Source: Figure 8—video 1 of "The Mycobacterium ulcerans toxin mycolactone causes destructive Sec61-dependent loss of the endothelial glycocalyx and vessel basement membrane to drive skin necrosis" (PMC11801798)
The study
The authors expose cultured primary human endothelial cells to mycolactone, which acts on the Sec61 translocon, and examine cell shape, adhesion, migration and monolayer permeability. They also test whether coating the culture wells with different laminins alters the cells' response.

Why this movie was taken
It is the solvent control (0.02% DMSO, no toxin) for a set of scratch assays; companion movies show mycolactone-treated cells with or without laminin coating. The caption mentions no coating for this well. Human umbilical vein endothelial cells (HUVECs) were grown to confluency in a well and a single line was scratched through the monolayer with a pipette tip before treatment. Greyscale live imaging in a zenCELL Owl incubator microscope, with no fluorescent marker; single panel. One image every 15 min for about 23 h; elapsed time is printed in red at lower right (00min to 23h:15min). A ruler at lower left is marked in steps of 100 µm up to 600 µm.

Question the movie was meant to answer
How do solvent-treated HUVECs behave at and around a scratch over about 23 h, and does the cell-free area change, and when?

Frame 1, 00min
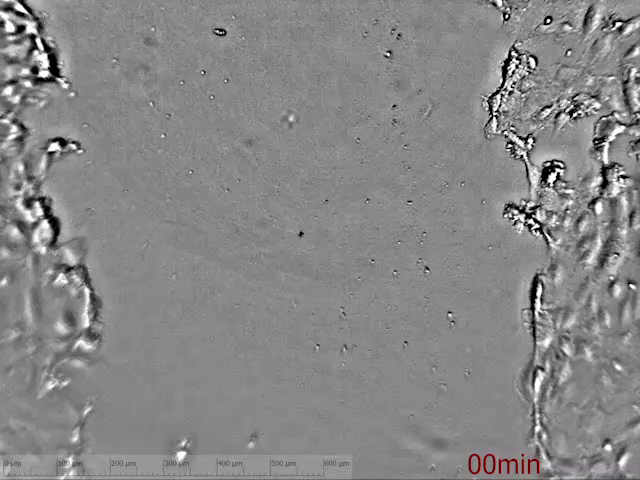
HUVECs line vessels as a flat sheet one cell thick, held to one another by VE-cadherin junctions and to the matrix beneath by integrins. Contact with neighbours normally keeps such cells quiet. In other endothelial scratch assays, losing neighbours on one side makes edge cells polarise, extend Rac-driven lamellipodia and crawl into the gap, pulling followers through their shared junctions. That work needs a steady supply of new integrins, other membrane proteins and secreted matrix, much of which enters the secretory pathway through Sec61, the translocon that mycolactone blocks. This well has only solvent, so it shows what the cells do with that pathway intact.

Here the monolayer has just been cut. Two opposing sheets face a bare strip roughly 800 µm wide, holding only scattered small particles, probably cell debris, and no spread cells. The margins are ragged and strongly refractile, so the border cells are thick, bunched or rolled back, probably because the tip tore them from their attachments and their actomyosin recoiled. Clumps on one margin are probably damaged or detached cells. Farther back, cells remain flat and in contact. A thin flap projects from the other margin, but one frame cannot separate an early lamella from torn sheet. Directed migration is not yet evident.

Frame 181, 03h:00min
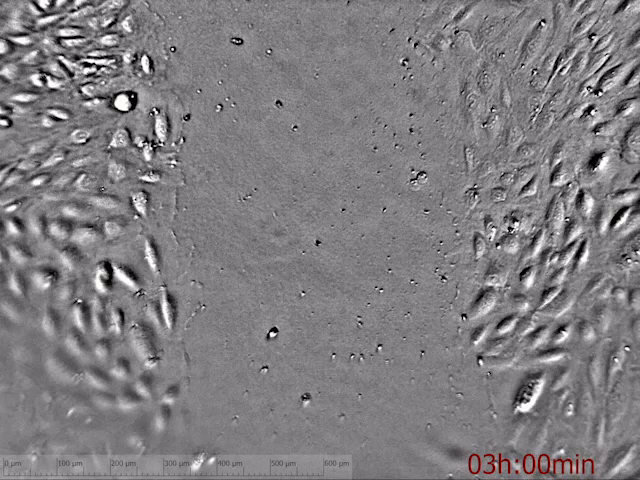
The endothelial sheets have re-spread and begun closing the gap collectively. The thick, rolled margins flattened mostly within the first 30 min, and the cell-free strip lost about 100 µm then, faster than it has since. This early gain was probably recoiled cells unfolding and reattaching through integrins they already had, so most border cells survived the scratch.

Lamellae form early: by 15–30 min one margin already holds a thin rim ahead of its cell bodies, and from about 45 min to 1 h broad, thin lamellae line much of the wound edge. Both fronts then advance fairly steadily, at roughly 40 µm/h each, leaving a strip about 500 µm wide. Cell bodies follow the lamellae, so this is now migration as well as spreading, probably driven by Rac-dependent actin polymerisation. The cells advance as sheets and almost none breaks away, which fits junctions holding leaders to followers. Three hours is too short for division to explain much of this closure; one bright, rounded cell behind a margin could be dividing or detaching.

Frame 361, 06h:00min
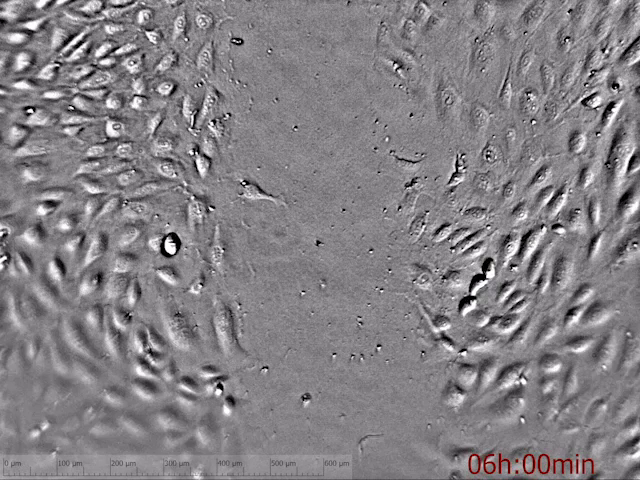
The two endothelial sheets keep closing the gap at close to their earlier pace. Each front advances roughly 30–35 µm/h, and the strip narrows from about 500 to 300 µm with no obvious pause. The two sides get there differently. Behind one margin even cells far from the edge stream inward at about 25 µm/h, whereas deep cells on the other side manage only about 10 µm/h, so that side probably relies more on spreading and thinning out near its edge. No holes open, so followers are probably pulled through junctions while crawling themselves. Many border cells are flatter, with visible nuclei.

Cohesion is not absolute: from about 4h30 one border cell pulls ahead at roughly twice the front's speed, and it now lies in the gap with a pointed protrusion aimed across it. A thin link to its neighbours cannot be excluded.

Proliferation has begun. The bright, rounded cell seen behind one margin at 03h00 shows a cleft at 03h15, is replaced by two smaller cells at 03h30, and these spread side by side by 04h00, so it divided rather than detached. Other bright rounded cells appear within both sheets. Such divisions are few, so migration probably still dominates closure.

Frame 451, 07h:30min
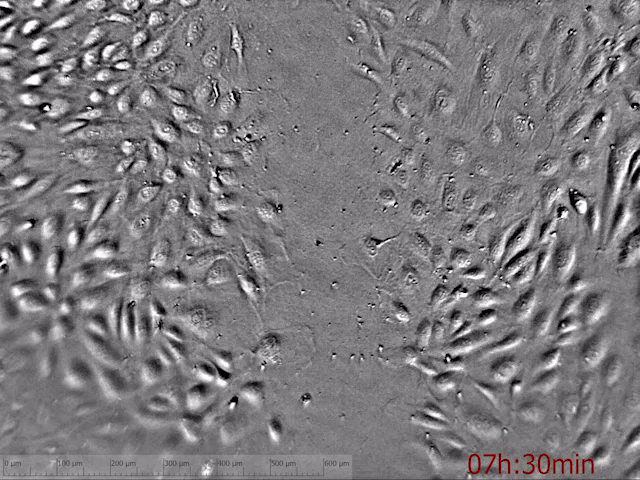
The two endothelial sheets keep converging, with no sign that migration is slowing. The gap narrows from about 300 to 170–190 µm, so each front still covers roughly 40 µm/h, and nowhere do they visibly touch. Broad lamellae lead locally: one border cell spreads a thin fan some 60–80 µm ahead of its nucleus, probably an actin-rich lamella gripping matrix through integrins.

The cell that ran ahead did not keep its lead. It lost its pointed protrusion at about 06h45 and barely advanced from 06h30 to 07h15, until the front drew level with it. The sheets therefore close the gap without relying on lone pioneers, although renewed junctions with that cell cannot be seen.

Two neighbouring divisions can be followed behind the same margin. One rounded cell has a bar across its middle at 06h15, probably a chromosome plate or early furrow, and two smaller cells lie at its site by 06h30. A second cell next to it rounds at 06h30, becomes two touching bright bodies at 06h45, and these separate and flatten by 07h15–07h30, as re-spreading daughters do. So few divisions would add little to closure.

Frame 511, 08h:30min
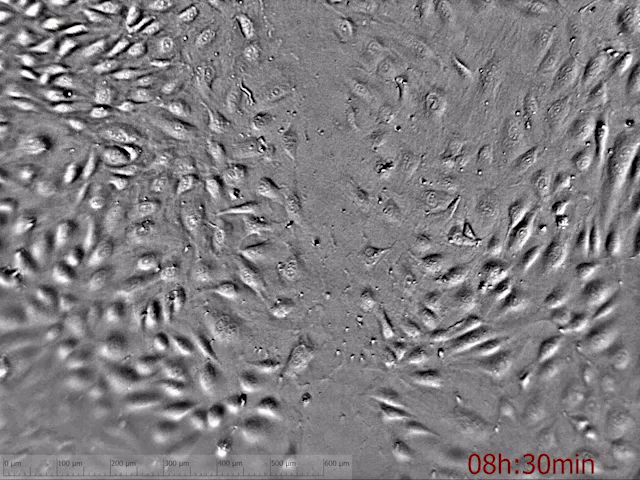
The two endothelial sheets keep migrating at about 35–40 µm/h each. The gap narrows from about 170–190 µm to roughly 90–110 µm along most of its length, without visible slowing. It is tightest where the broad fan-forming cell leads: its nucleus has moved about 50 µm into the space its lamella had spread over, as expected if the adhered lamella pulls the cell body forward. Its faint leading rim now lies close to the opposing cells, but I cannot tell whether they touch, so there is no evidence yet that contact is stopping either sheet. The former pioneer moves again: it advances about 45 µm in the hour and stays among the foremost cells, now keeping pace with its sheet rather than outrunning it. A small dark particle, probably debris it picked up, travels with it.

A division can now be followed well behind one margin: a cell contracts by 08h00, two touching rounded bodies occupy the same spot at 08h15, and they are flattening by 08h30. Other cells round briefly within both sheets, so proliferation continues, but it still looks too sparse to drive closure.

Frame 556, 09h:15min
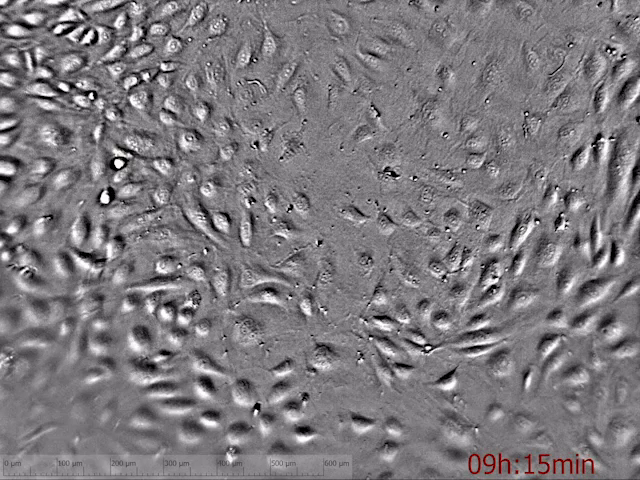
The opposing endothelial sheets are now meeting, so closure is moving from migration across bare matrix to joining of the two fronts. Until about 09h00 they still flank a continuous, narrowing strip. By 09h15 that strip can no longer be followed from end to end; at most a smooth patch remains between some border cells. It disappears sooner than 35–40 µm/h per front would predict, probably because very thin lamellae had already spread beyond the visible edges.

The fan-forming cell reaches the other sheet among the first: its nucleus advances some 40 µm, and from 09h00 faint lines span the space ahead of it. Nuclei from the two sides stay apart rather than piling up, which fits lamellae meeting edge to edge. In other endothelia such contacts mature into VE-cadherin junctions, but these cannot be seen here. The former pioneer lies in this meeting line, level with its neighbours.

Far behind one margin, two cells about 65 µm apart become bright and round, probably entering mitosis, though detachment is possible.

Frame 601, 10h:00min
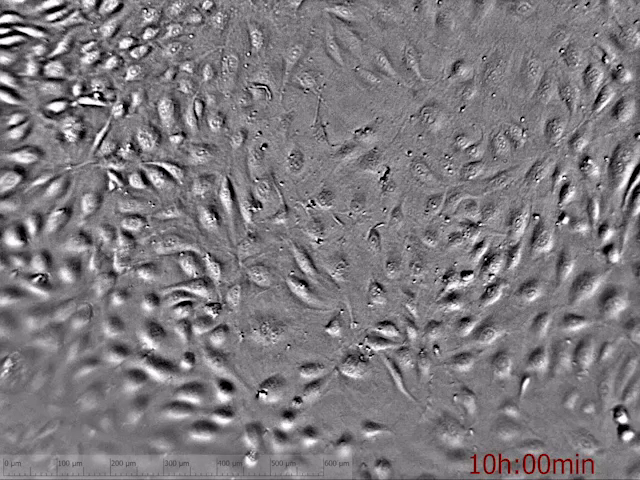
The meeting sheets are now filling the former scratch with cell bodies, and contact has not yet stopped movement. No continuous cell-free strip reappears, and nuclei from both sides now lie closer together along the old midline. Behind the meeting zone, one large granular cell still advances about 30–35 µm in 45 min, so followers are probably still being drawn in and crawling. Several midline cells become spindle-shaped with long thin tails, which fits active rearrangement before stable junctions form. One smooth patch, bordered by a thin curved process, could be a residual opening or very flat lamella.

A division can be followed far behind one margin: an oval cell carries a bar across it at 09h45, probably the chromosome plate, and two touching bodies replace it by 10h00. The two bright cells noted at 09h15 lost their round form within 15 min, leaving small bright fragments nearby, so their fate as dividing or dying cells is uncertain.

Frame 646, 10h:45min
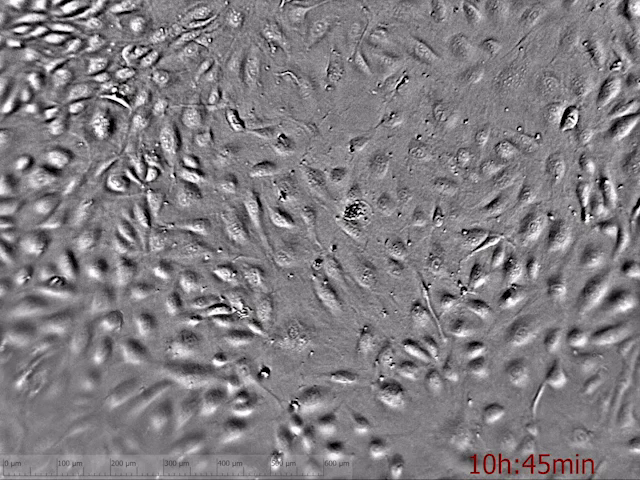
The joined endothelial sheets have shifted from advancing to rearranging in place: cells keep changing shape, but net movement toward the old midline is weakening. The large granular follower gains about 20–25 µm in 45 min, less than before, once a shift of the whole field after 10h30 is discounted. A spindle-shaped cell near the midline hardly moves over the last 15 min. Contact inhibition of migration probably contributes, although junctions are not visible and the interval is short. No cell-free strip reopens. The smooth patch persists between slender cells, so a small opening or a very thin lamella remains possible there.

At the midline a rounded, foamy, granular body appears by 10h45. It could be a blebbing, dying cell or a cell loaded with debris.

The daughter-like pair seen at 10h00 is no longer round at 10h15, probably because both cells re-spread. On the same side, a flat cell contracts into a bright, compact one by 10h45, possibly entering mitosis.

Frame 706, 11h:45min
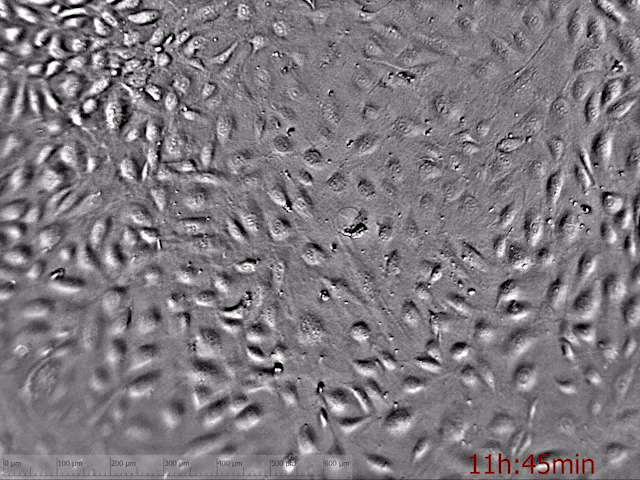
The rejoined endothelial sheet is settling into a more even monolayer while its cells keep shuffling within it. The large granular follower moves only about 20–30 µm in an hour, some of it possibly shared field shift, so inward drift is still slowing. Flat cells with oval nuclei now occupy most of the old midline, including the smooth patch, which therefore was probably thin lamella or a small opening since covered. A few cells nearby instead lie stretched in parallel streaks, perhaps under tension. Behind one margin, tightly packed cells become slender and change arrangement, and a triangular cell with thin processes appears only at 11h15. Contact has thus not frozen the sheet.

The foamy midline body is a thin-walled, clear sphere about 45 µm across with dark granules gathered to one side; the clear part is plain from 11h15, and the granules shift around its rim by 11h45. This argues against division and fits a dying, ballooned or vacuolated cell lying in or on the sheet, which stays closed around it. A bright cluster seen only at 11h15 may be mitotic or detached cells.

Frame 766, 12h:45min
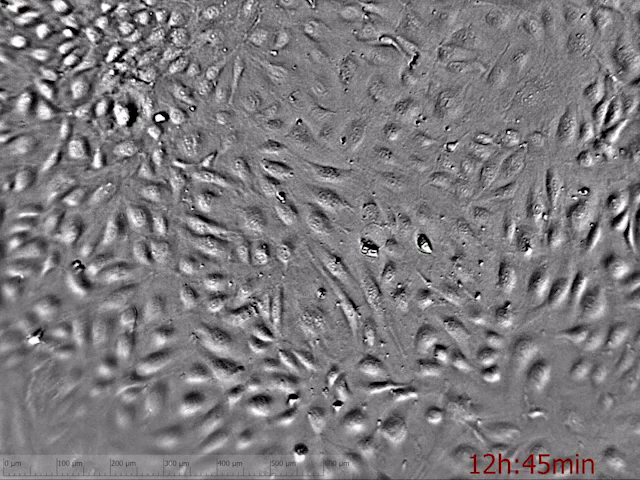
The closed endothelial sheet remains intact and keeps remodelling, with cells now exchanging positions and aligning more than advancing. No cell-free strip reopens. Near the old midline, several cells stretch into parallel spindles roughly along the former scratch, extending the streaks seen earlier; local tension or guidance by neighbours probably aligns them. Movement is uneven: a large granular cell by the midline shifts only about 15–20 µm in the hour, whereas a cell well behind one margin still moves about 35–40 µm inward, so contact has probably slowed migration without stopping it.

The foamy midline body keeps its clear, thin-walled compartment and its cap of dark granules, and it is carried along with the sheet without spreading. This fits a dying or ballooned cell resting on the monolayer. A refractile, oval body about 90 µm away at 12h45 looks different, with no clear compartment, and may be a cell rounding for mitosis.

Behind the same margin, a large granular cell thickens and is round by 12h15, then stays round for 30 min without a visible plate or furrow, so mitosis and detachment both remain possible.

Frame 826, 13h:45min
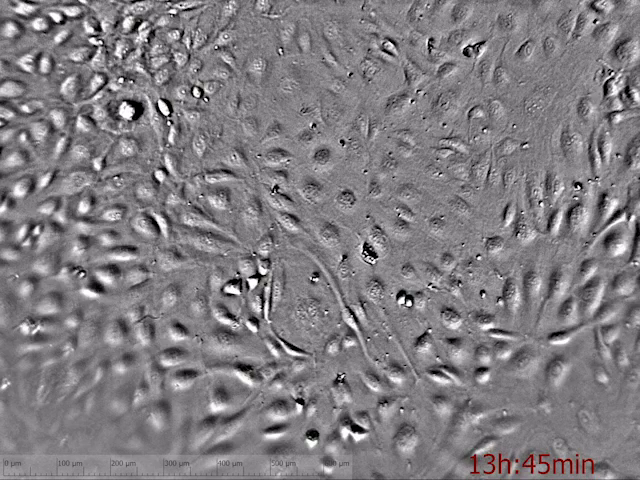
The closed endothelial sheet stays continuous while tension and turnover reorganise it. Close to the old midline, a spindle cell draws out into a longer, thinner curved process, while a large, flat granular cell beside it hardly moves. Slender neighbours now border this cell, and several compact, bright cells bunch at one side by 13h45, perhaps through crowding or retraction. On the opposite side, cells form a fan converging on taut, thin processes, probably by pulling on one another through junctions and actomyosin.

Cells still appear to divide: one is compact by 13h15, elongated by 13h30 and two-part by 13h45. A bright body near the midline at 13h30 becomes a touching pair by 13h45, consistent with daughters. The oval midline body seen at 12h45 is gone by 13h00, with two smaller cells at its place, as a division could leave; the foamy body persists with its clear compartment. A large round cell far behind the margin, probably the one noted earlier, remains undivided, making ordinary mitosis less likely.

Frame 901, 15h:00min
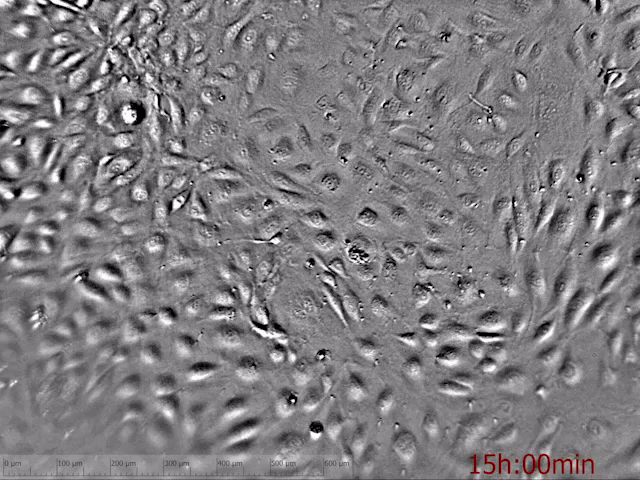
The closed endothelial sheet is relaxing some of its local strain while staying continuous. Near the old midline, the spindle cell's long curved process shortens in steps until only short, slender cells remain by 15h00, probably because its rear adhesions released and actomyosin pulled it in. The bunched bright cells beside it mostly flatten between about 14h15 and 15h00, so that bunching was reversible contraction or crowding. Across the sheet, the fan changes shape but does not dissolve: at 15h00 slender cells and a long process still point to its focus. The large flat granular cell barely moves. Contact therefore permits remodelling with little net migration.

The foamy midline body varies in outline, but its thin rounded wall can still be made out at 15h00 around the granules. It has not re-spread as a healthy cell would, which still fits a dying or ballooned cell, or debris held by one.

The bright midline pair is no longer round at 14h00, as re-spreading daughters would be. Another cell nearby rounds and then compacts by 14h15, possibly in mitosis. The large round cell far behind the margin still has not divided.

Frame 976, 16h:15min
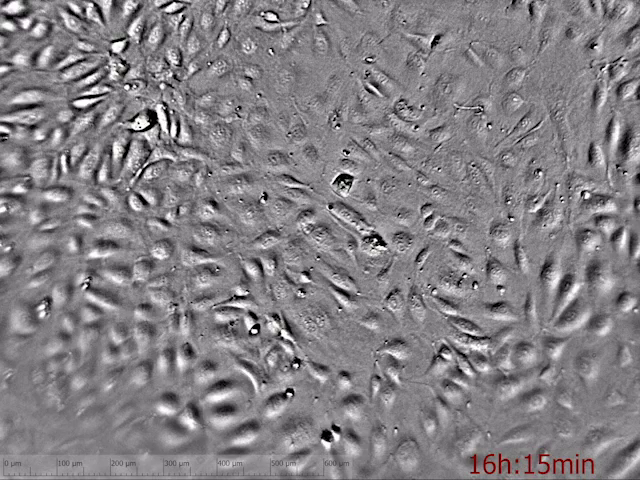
The closed endothelial sheet stays continuous and keeps redistributing tension. Far behind one margin, slender cells turn into a radial array pointing at a refractile cluster, probably a contractile focus pulling on neighbours through junctions. Nearby, a cell draws out a thin, curved, branched process from 15h30; its far arm has shortened by 16h15. The large flat granular cell, almost still until 15h00, now drifts about 35 µm, so movement within the sheet has picked up again here.

The large round cell behind that margin gains a point on one side by 16h15, but it stays thick, refractile and undivided. It has therefore neither divided nor re-spread; a failed or prolonged mitosis is only a guess.

The foamy midline body, its thin rounded wall still visible at times, now sits at one end of a long spindle cell seen from 15h45. That cell may have bound or be engulfing it.

A granular cell beside it stays flat until 16h00, then contracts sharply by 16h15, possibly entering mitosis. Other cells compact briefly around 15h15–15h30, but I cannot trace daughters.

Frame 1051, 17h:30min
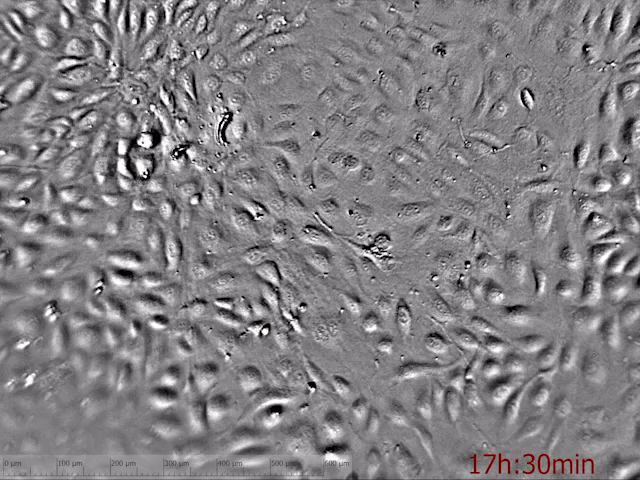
The closed endothelial sheet stays continuous while one of its cells breaks apart. Behind one margin, the cell with the curved, branched process turns between 16h15 and 16h30 into a string of refractile beads, about 100 µm long, lying along the same line. By 16h45–17h00 the beads have gathered into compact crescents and granules, and a second refractile rod appears nearby among scattered particles. Such beading fits apoptotic fragmentation, though no marker confirms it. No hole opens, so neighbours probably stay joined or spread beneath the pieces.

The large round cell next to it stays whole, thick and undivided to 17h30, so the fragments are not its remains. Another neighbour rounds up with a granule on it by 17h30, perhaps having bound or engulfed a piece. Beside them, a bright spindle cell at 17h15 becomes two bodies end to end at 17h30, consistent with division.

The radial array persists, suggesting sustained traction. Across the sheet, the opposite fan disperses into rounder, packed cells.

The contracted midline cell becomes a touching pair at 16h30 and two smaller cells by 16h45, so it divided. The foamy body broadens by 16h45 and lies against a living cell's nucleus, in line with thin processes that may belong to neighbours.

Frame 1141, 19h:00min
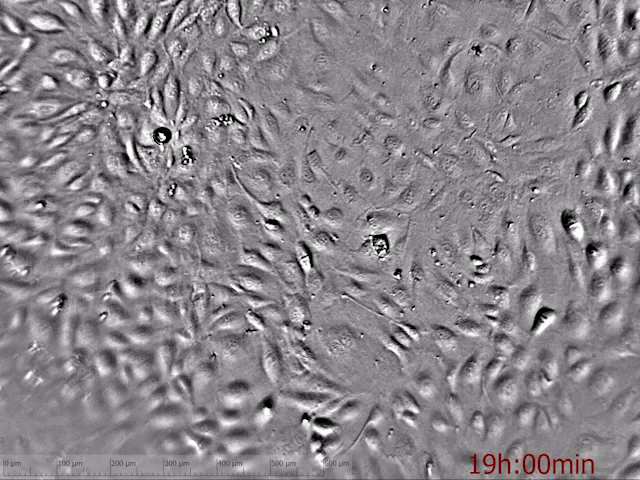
The closed endothelial sheet stays continuous while a cell within it apparently dies and is condensed into debris. Behind one margin, the large round cell and the rounded neighbour carrying a granule persist until 17h45. The neighbour flattens or shrinks by 18h00, but by 18h15 the large round cell, after hours of staying round and undivided, has become a granular, blebbed mass about 60 µm across. Within 15 min a dense, refractile sphere of roughly 35 µm replaces it and persists. Blebbing followed by abrupt shrinkage supports death, probably apoptosis driven by actomyosin contraction, though no marker confirms this. Nearby, the refractile crescent left by the earlier broken cell is a granular clump by 18h00. Slender neighbours come to point at the sphere and no hole opens, so they may be closing in beneath it.

The radial array persists. Toward the old midline, cells align into spindles from about 18h15 and one draws out a taut process, so local tension keeps shifting. The foamy body becomes compact and refractile, leaving its living or dying state unresolved.

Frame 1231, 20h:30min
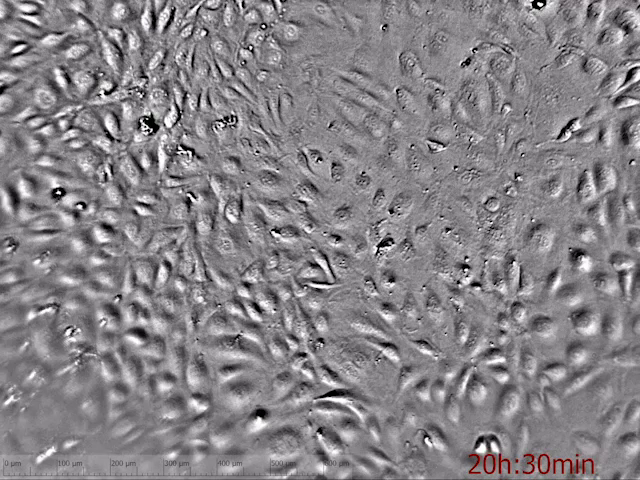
The closed endothelial sheet stays continuous while dead material breaks down, cells divide and tension shifts. The dense sphere behind one margin keeps its smooth outline until 19h30, then by 19h45 becomes an irregular, dark granular clump that persists. A corpse that loses its rounded form this abruptly has probably fragmented or lost membrane integrity. Cells stay packed against it with no hole, but I cannot tell whether they are engulfing it.

Division continues nearby: an oval, refractile cell at 19h30 is replaced by two touching bright bodies at 19h45, which are no longer round at 20h00, as expected of re-spreading daughters. A mirror-image pair elsewhere at 20h30 may be another division.

The radial array loosens as its slender cells become more oval, so its traction was not permanent. Near the old midline, taut processes frame a triangular space from 19h30, then change again, while the large flat granular cell drifts about 45 µm. The foamy body shrinks to a small, dark, irregular remnant by 20h30, favouring death or debris.

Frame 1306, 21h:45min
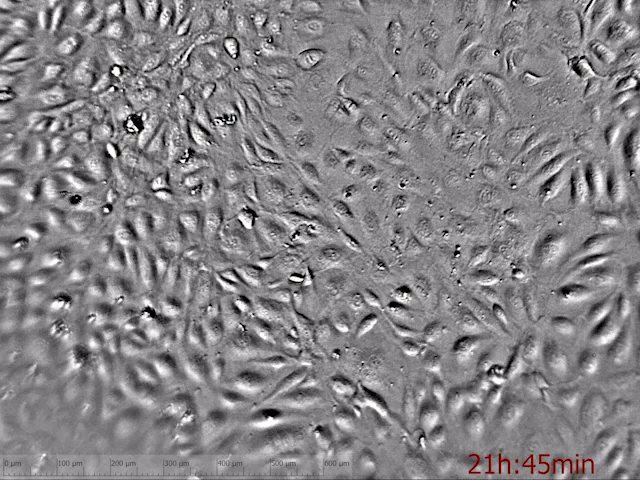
The closed endothelial sheet stays continuous while tension draws a new group of cells into line. Behind one margin, rounded and oval cells lengthen from about 21h00, and by 21h45 many lie in a broad fan; nearer the old midline, slender neighbours also point toward a shared focus. This slow, coordinated change probably reflects actomyosin pulling through junctions and matrix adhesions, although crowding could align them too. Beside the focus, one cell becomes strongly refractile and elongated by 21h30, then bunches at one end by 21h45 while keeping a long process.

Near the old midline, the triangular frame collapses into compact bodies between 21h00 and 21h15, probably as taut processes retract, and no hole remains. The large flat granular cell drifts about 30 µm.

The mirror-image pair has lost its bright, rounded form by 20h45, consistent with daughters re-spreading. A cell beside the dead granular clump rounds by 20h45 and stays refractile until 21h30, without a traceable division. The clump itself persists, so clearance is slow. Farther back behind the same margin, a new dark, granular mass appears among packed cells at 21h45, possibly another cell dying.

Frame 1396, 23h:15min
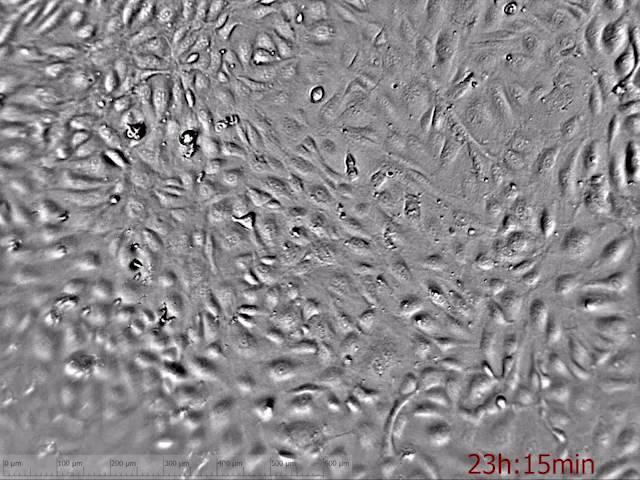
The endothelial sheet ends the movie closed: 14 h after the fronts met, no cell-free strip reopens, so solvent-treated HUVECs both close the wound and maintain closure. Tension still moves around within it. The broad fan behind one margin is reshaped as taut processes at its focus disappear, although several of its cells stay elongated. Far behind the opposite margin, slender cells converge on a new star-like focus from about 22h45, probably pulling through junctions and adhesions. Near the old midline, a long curved process forms by 22h30 and persists, while the large flat granular cell drifts about 25 µm.

Turnover continues too. In the fan, a cell rounds at 22h00–22h15 and is replaced by two touching bodies at 22h30, consistent with division. Beside the old dead clump, a second granular, blebbed mass appears at 22h30 and becomes dense and refractile by 22h45, suggesting another death. Farther back behind that margin, a slender cell turns into a string of beads at 22h45 and into scattered granules by 23h00–23h15, so a further cell probably fragments. Neighbours leave no visible hole, though brightfield-type contrast cannot show whether their junctions form a tight barrier.

